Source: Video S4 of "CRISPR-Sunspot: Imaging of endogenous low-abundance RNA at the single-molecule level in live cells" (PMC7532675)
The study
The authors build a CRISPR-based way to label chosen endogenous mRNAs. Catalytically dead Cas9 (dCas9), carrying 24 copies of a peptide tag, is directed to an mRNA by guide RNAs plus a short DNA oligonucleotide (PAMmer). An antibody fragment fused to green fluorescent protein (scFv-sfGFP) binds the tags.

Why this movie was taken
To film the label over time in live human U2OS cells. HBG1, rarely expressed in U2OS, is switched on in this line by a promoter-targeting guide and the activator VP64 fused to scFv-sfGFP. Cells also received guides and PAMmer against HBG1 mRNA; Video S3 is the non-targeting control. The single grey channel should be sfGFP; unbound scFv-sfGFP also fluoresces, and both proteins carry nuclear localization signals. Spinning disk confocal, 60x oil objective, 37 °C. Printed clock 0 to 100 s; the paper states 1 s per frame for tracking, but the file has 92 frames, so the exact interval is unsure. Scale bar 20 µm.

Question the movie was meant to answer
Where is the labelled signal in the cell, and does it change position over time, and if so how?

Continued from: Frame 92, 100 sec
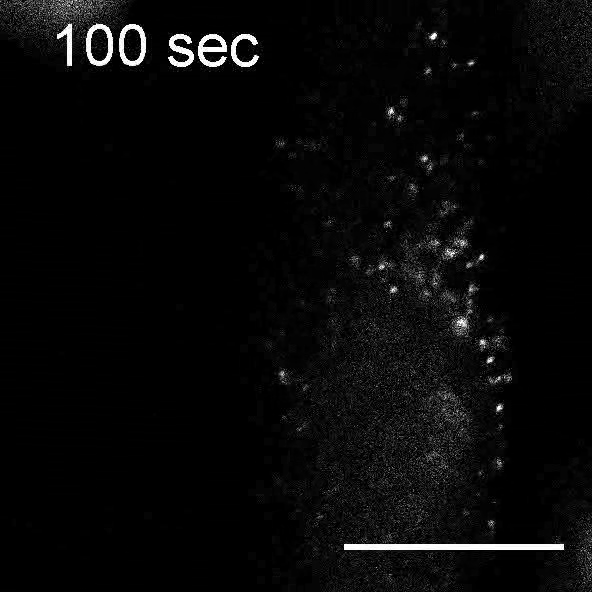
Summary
In this U2OS cell, VP64 switches on HBG1, and dCas9 guided to the transcript should gather scFv-sfGFP into bright points above the unbound pool. From 0 s, puncta lie mostly in cytoplasm, crowding one nuclear end and flank, while the presumed nucleus stays diffuse apart from a broad brighter patch. Most bright puncta shift about 0.1 µm over 4–11 s and mostly less than 0.5 µm over 100 s, consistent with anchoring or crowding.

A weaker minority moves intermittently. At 36–41 s three particles slip outward together, each by 0.6–0.7 µm: an outer punctum, a weak one beyond the perinuclear cluster and the lateral-edge particle. The weak one goes on to about 2 µm by 47 s, joined by a neighbour that moves about 1.8 µm; both later fall partly back but end well outward. The lateral-edge particle reverses often, jumps at 52–55 and 83–85 s, and ends about 2.2 µm from its start, so caging alone does not describe it. One punctum brightens into view over 63–67 s and shifts about 0.8 µm near the end. No export or sustained fast run is visible.

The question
The movie answers this partly. Location is clear: throughout, the puncta are cytoplasmic and largely perinuclear, with only diffuse nuclear label and no evident transcription site in this plane. Position does change, but modestly: most puncta are confined, while a few step, pause or drift (36–47, 52–55 and 69–99 s). Whether motors, moving organelles or diffusion cause this remains open, because the moving spots are weak, the plane is single and particles faster than the frame interval would blur. The non-targeting control (Video S3) helps with identity: its nucleus is brighter and its cytoplasm shows no puncta. The puncta therefore probably depend on HBG1 targeting or activation, although one control cell of different brightness cannot exclude aggregates, and an independent RNA probe is still needed. The stillness is itself a warning: β-actin mRNAs diffuse at 0.1–0.4 µm²/s in fibroblasts (PMC4764586), far faster than these particles, and globin has no signal peptide to dock its ribosomes on the endoplasmic reticulum.

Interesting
First, three particles 10–16 µm apart start moving the same way at about 36–37 s and at about the same 0.15 µm/s, and a fourth follows at 42 s, while dozens of neighbours hold. They may share a moving cytoskeletal or organelle network; with so few, coincidence is possible. Confidence is low to moderate. Faster volumetric imaging with tubulin and endoplasmic reticulum markers, with and without nocodazole, would test this.

Second, the lateral-edge particle progresses despite reversals, and its two largest jumps have nearly the same direction. It often dims while moving and brightens on stopping. It could ride an organelle on one track or alternate between opposing motors; RNA granules and mRNA can travel on lysosomes in U2OS cells (PMC6890474). The net displacement is secure; the mechanism is not. Longer tracking with LysoTracker and actin or motor inhibitors could separate these.

Third, label borders two dark hollows beside the nucleus, about 2–3 and 1.5–2 µm wide, that last the whole movie although their outlines vary. They could be organelles with associated mRNA or probe, or simply regions that exclude label. Their persistence is fairly secure, their identity is not. LysoTracker, a Golgi marker, and HBG1 single-molecule FISH in the same cell would distinguish them.

